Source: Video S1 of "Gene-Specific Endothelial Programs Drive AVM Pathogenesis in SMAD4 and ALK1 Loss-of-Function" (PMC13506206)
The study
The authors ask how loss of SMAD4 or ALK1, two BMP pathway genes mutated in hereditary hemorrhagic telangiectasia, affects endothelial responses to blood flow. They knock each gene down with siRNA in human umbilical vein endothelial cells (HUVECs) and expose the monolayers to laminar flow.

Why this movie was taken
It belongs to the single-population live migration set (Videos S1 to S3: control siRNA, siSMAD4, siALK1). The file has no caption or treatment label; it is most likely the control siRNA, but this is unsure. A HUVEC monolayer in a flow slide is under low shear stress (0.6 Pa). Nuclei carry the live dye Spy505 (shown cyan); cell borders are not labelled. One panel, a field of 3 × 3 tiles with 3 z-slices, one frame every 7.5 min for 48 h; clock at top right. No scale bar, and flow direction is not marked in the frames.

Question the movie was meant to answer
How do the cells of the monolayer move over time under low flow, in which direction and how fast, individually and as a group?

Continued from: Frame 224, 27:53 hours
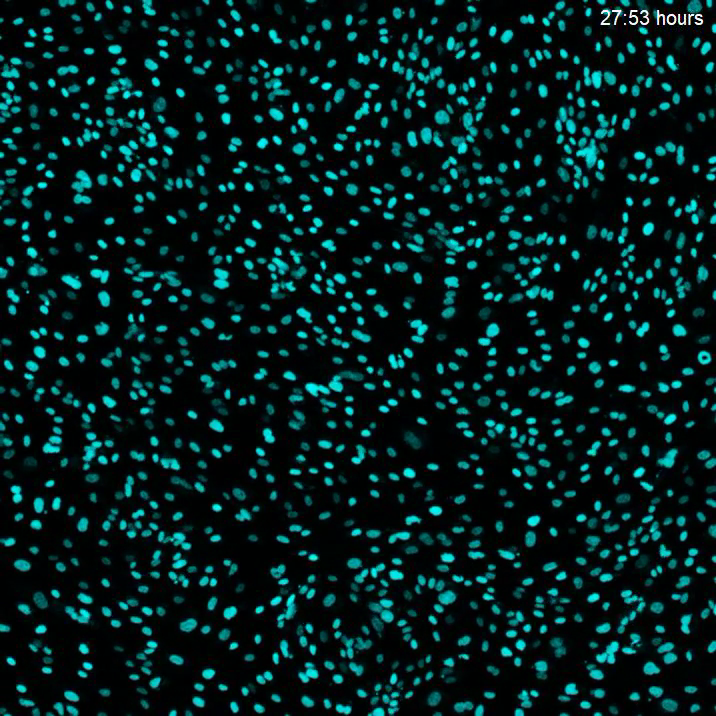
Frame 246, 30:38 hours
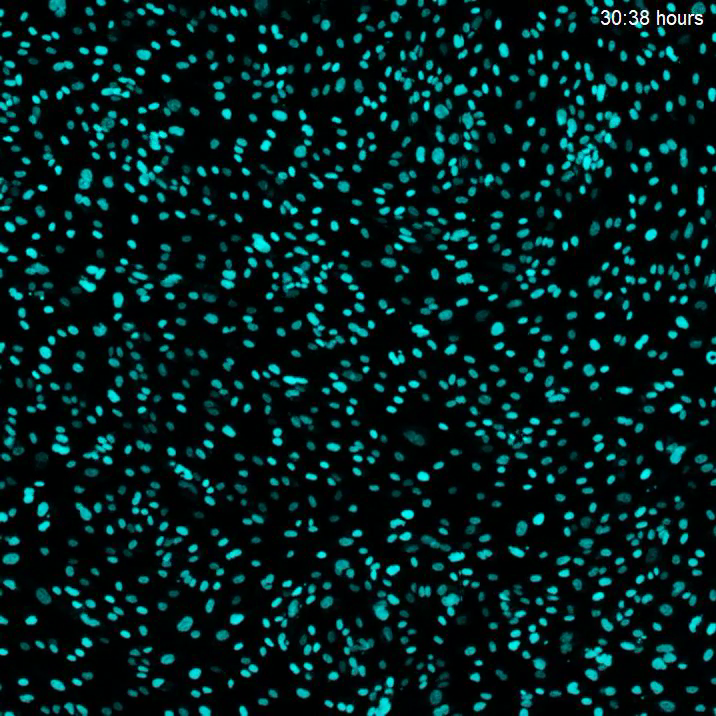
The endothelial cells continue their slow rightward drift, now most evident in the upper left and absent from the lower left: 65% of displaced nuclei end up further right. In the left half, several large nuclei, including the pair that had hardly moved, shift about half to one and a half typical nuclear lengths that way, fairly steadily. A bright nucleus near the centre and the ring-shaped one at the right margin do the same. Stage drift cannot explain it, since one region moves and another does not, and a bright elongated nucleus left of centre goes about two lengths the opposite way, faster after 29:15.

The drift is smaller than it was ten hours earlier because cells are slowing generally, to about 0.35 nuclear lengths per hour. Meanwhile alignment creeps up: some 44% of elongated nuclei lie within 30 degrees of the left-right axis. Slowing together with orientation fits cells settling under shear, but it would also fit a layer that is simply maturing. Only one clear division is seen, so the burst is over.

Packing keeps changing locally. Loose nuclei left of centre gather into a tight clump by about 29:45, while others come to curve around a nucleus-poor patch near the left edge. The upper-right cluster persists.

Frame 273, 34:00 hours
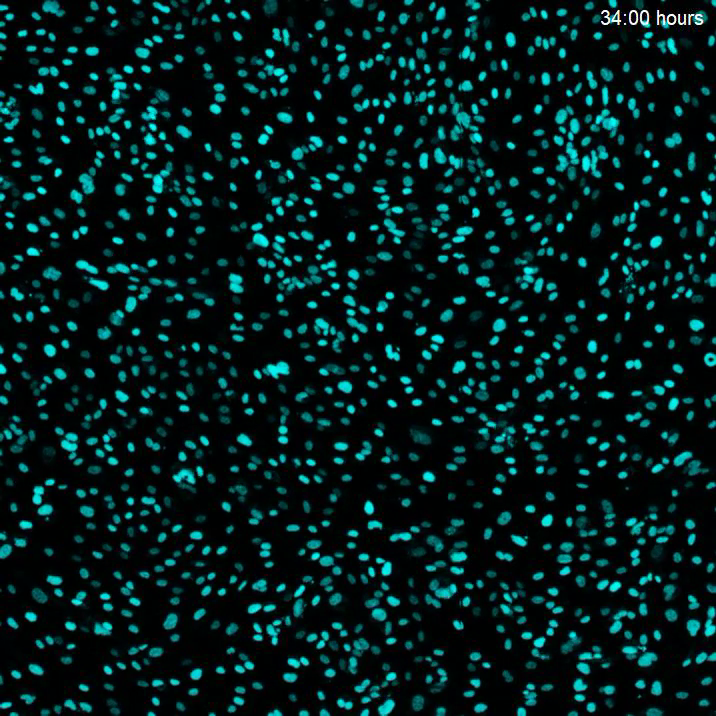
The endothelial layer's rightward drift weakens but does not disappear: 62% of displaced nuclei still end up further right, almost all of the gain now in the upper half, while the lower half stalls. Large nuclei in the left half barely move, one in the lower left shifts about one length the other way, and the ring-shaped nucleus is almost still. Cells are slower everywhere, at about 0.3 nuclear lengths per hour, half the early rate, so a smaller drift partly reflects quieter cells.

Packing keeps shifting. The upper-right cluster, compact for many hours, loosens gradually until several nuclei stand apart, so its cells are not permanently bound. Left of centre, a bright elongated group bunches into a tight clump by about 32:15 and stays there. Nearer the left edge, a clump draws out into a loose file of stretched nuclei by about 32:53, probably under tension from neighbours.

Spy505-positive specks now gather among nuclei near the right margin. A hazy bright body appears over a pale nucleus in the lower right by 32:53, then dims. Both may be dying cells, but debris remains possible.

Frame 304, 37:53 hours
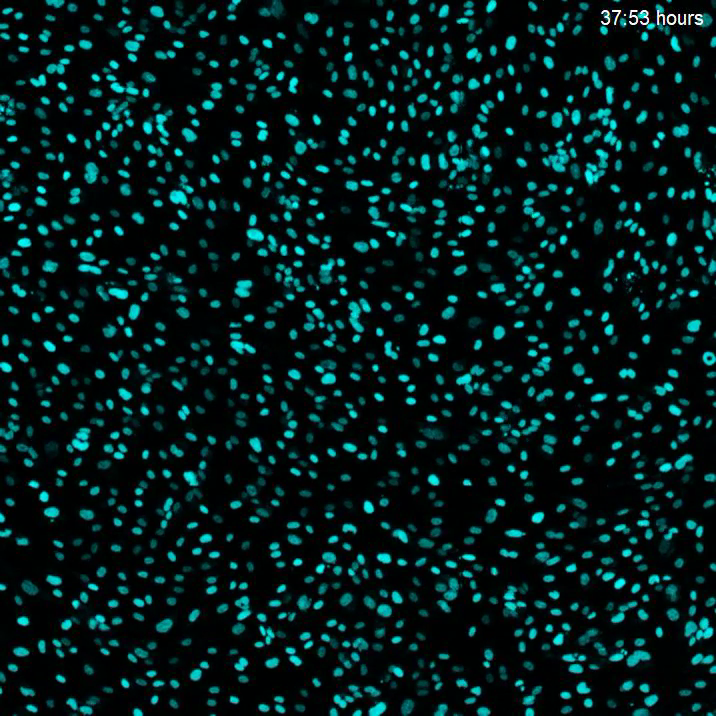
The endothelial layer moves mostly as independent cells and small groups, with a faint common drift still beneath them: 65% of displaced nuclei end up further right, but the average gain is under a fifth of a nuclear length in almost four hours. Large nuclei hardly take part. The tight bright clump left of centre, which had stayed put, stretches out and travels about four typical nuclear lengths toward the upper left, pausing beneath the large nuclear pair. That pair shifts less than one length to the right, while bright nuclei above and to its left go one to two lengths that way, so neighbours still slide in opposite directions.

Crowding is again passed around. The upper-right cluster opens further into smaller groups. In the upper left, a steep column of nuclei spreads into a looser slanting group by about 36:38. Junction-coupled cells probably yield when their traction partners leave. No clear division is seen, so the layer is both slower and less proliferative than a day earlier.

The ring-shaped nucleus and several large ones barely move, which makes stage drift unlikely. Spy505-positive specks persist near the right margin and a new cluster appears at the right edge, probably apoptotic fragments, though debris is possible.

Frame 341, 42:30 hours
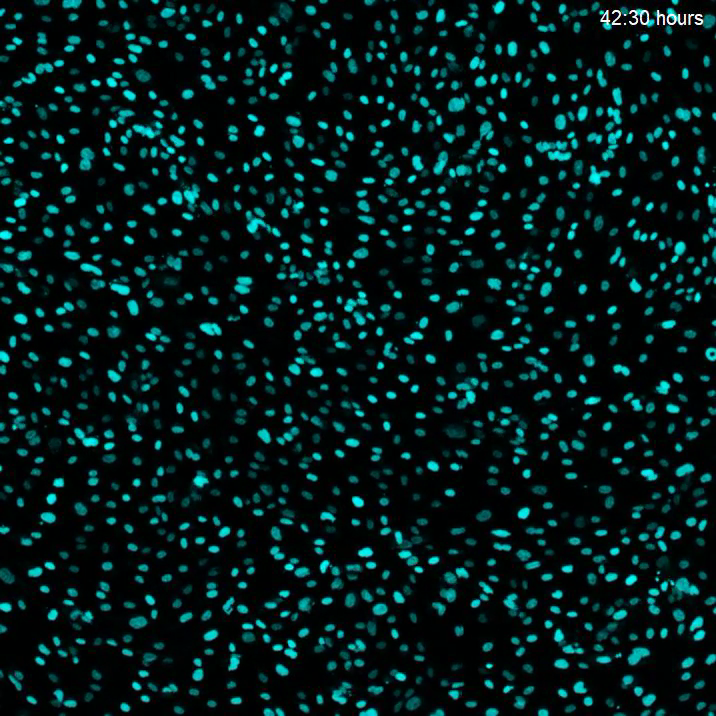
The endothelial layer has now lost its common drift: displaced nuclei go left and right almost equally (52% right), and strongly held cells sit beside mobile ones. Nuclei nevertheless lie more alike than before, with nearly half of the elongated ones within 30 degrees of the left-right axis, so orientation has built up while movement has faded. Cells may be settling along an axis set by flow, but that axis is not marked.

The large nuclear pair left of centre and several other large nuclei hardly move. The bright clump just below that pair travels steadily leftward by about three typical nuclear lengths. A thin, Spy505-positive sliver stays behind, perhaps a squeezed or dying nucleus. Large pale nuclei elsewhere diverge, with one in the lower left shifting outward and another near the centre going the opposite way. Typical speed is about 0.27 lengths per hour, under half the early rate.

In the upper left, nuclei gather side by side in a short row by about 41:00, which then loosens. The ring-shaped nucleus moves only about half its diameter.

The speck clusters near the right margin largely clear, while a few specks appear in the lower right. Flow may have washed the fragments away, or neighbours may have engulfed them; nuclear label alone cannot distinguish these.

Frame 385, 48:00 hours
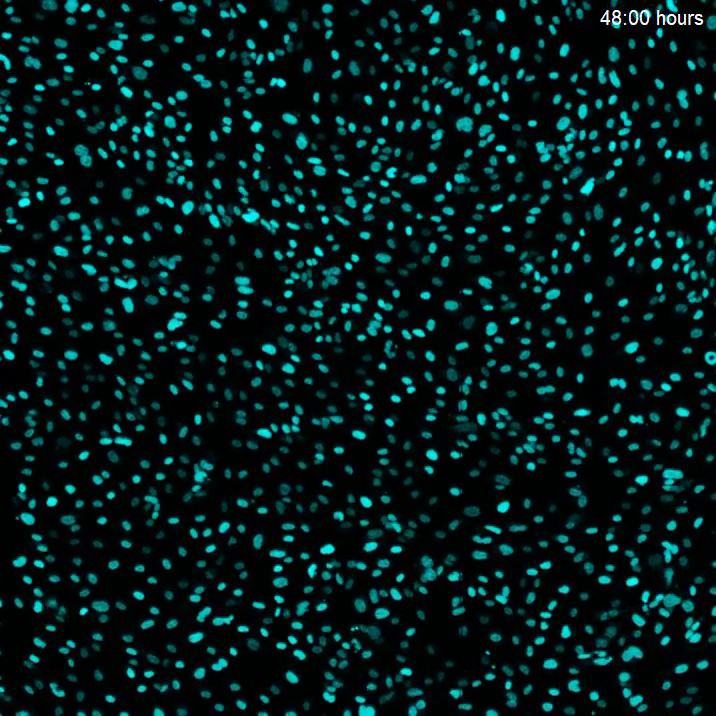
The endothelial layer ends 48 hours as a populated, much quieter sheet. Its cells move at about 0.25 nuclear lengths per hour, well under half the early rate, and have no common heading overall, though large nuclei again tend leftward, about three in five. Nuclear alignment is at its strongest but still modest: 47% of elongated nuclei lie within 30 degrees of the left-right axis, tilted slightly to one side, against 35% at 05:00.

The bright clump below the anchored nuclear pair travels nearly four more typical nuclear lengths leftward, faster after about 46:00. Meanwhile, a large nucleus in the upper centre moves about two the opposite way and across. The ring-shaped nucleus hardly moves.

Local order is still made and undone. The crowded upper-left group loosens into separate nuclei, while just below it a bright cluster opens into a slanting file by about 46:00 that lasts to the end. Nearby, a bright elongated nucleus slides against a stationary neighbour by 45:15 and curves over it, perhaps squeezed where their cells meet.

At 0.6 Pa any effect of flow is therefore slow and partial. Slowing and alignment could be responses to shear or maturation of the layer; deciding would require a known flow direction, a static layer and comparison with SMAD4- and ALK1-depleted cells.

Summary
This endothelial layer stays populated for 48 hours but its behaviour changes. Loose, probably dead material goes mostly within the first quarter of an hour, and early Spy505 brightening probably reflects dye uptake. The cells then shuffle vigorously, forming short files that dissolve within hours. From about 12 hours a slow drift to the right emerges beneath this disorder. It is widest at 16:00–20:38, when about 70% of displaced nuclei go that way, then weakens and is gone by about 42 hours. A burst of division accompanies it: of about 60 divisions clearly followed, 37 fall between 16 and 24 hours. Cells slow throughout, and nuclei gradually favour one axis, so movement fades as modest alignment builds. Nuclei number about 1,300 at the start and 1,220 at the end, so losses, including nuclei leaving the field, slightly exceed divisions.

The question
Individually, cells wander: a typical nucleus covers about 0.6 nuclear lengths per hour early and 0.25 at the end, roughly 9 falling to 4 µm/h if nuclei are 15 µm long. The fastest twentieth reach about 1.5 lengths per hour early. Neighbours' movements are only weakly correlated, and the correlation fades within four to six lengths, so coupling is short-ranged and its basis in junctions is a guess.

As a group, the cells drift right by almost three nuclear lengths between about 11 and 38 hours. Differences between regions and between large and small nuclei mean that stage drift cannot account for it. Elongated nuclei within 30 degrees of the left-right axis rise from 35% at 05:00 to 47%. In other work, shear near an endothelial cell's set point elongates and aligns cells and arrests their cycle, and at a lower shear (0.1 Pa) SMAD4-depleted HUVECs aligned within 48 hours while controls did not (PMC10503796). In two companion recordings, also unlabelled, group drift also runs mainly left or right, so the flow axis is probably horizontal. Upstream cannot be told from downstream, the treatment is unconfirmed and there is no static layer, so flow as the cause remains unproven.

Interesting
1. Large and small nuclei differ in heading. In the first 5 hours about two thirds of large nuclei go left while small ones divide evenly; during 12–18 hours small ones go right and large ones hardly do; at the end large ones again tend left. One companion recording shows a similar leftward bias of large cells. Cell size or ploidy may change how a cell reads flow, or large cells may be pushed aside. The difference is fairly certain, its cause a guess. Tracking cell area, DNA content and Golgi position with flow reversed would test it.

2. Divisions come as a wave, scattered over the layer, peaking near 21–22 hours. Cells may have re-entered the cycle together after the change to flow or medium, then stopped; arterial shear is known to arrest the endothelial cycle (PMC5732288). The wave is clear, the trigger unknown. A FUCCI reporter with static and medium-change controls would tell. Speck clusters that appear and clear (20:38; 37:53–42:30) are probably apoptotic; a caspase-3 reporter would show how deaths balance births.

3. A ring-shaped nucleus persists throughout, and a large nuclear pair stays together from about 20:38 to 48:00. In other cells, ring nuclei can follow faulty mitosis; the pair may be one binucleate cell after failed cytokinesis. Persistence is fairly certain, origin a guess. Membrane, lamin and centrosome labels, with lineage tracking, would test this.

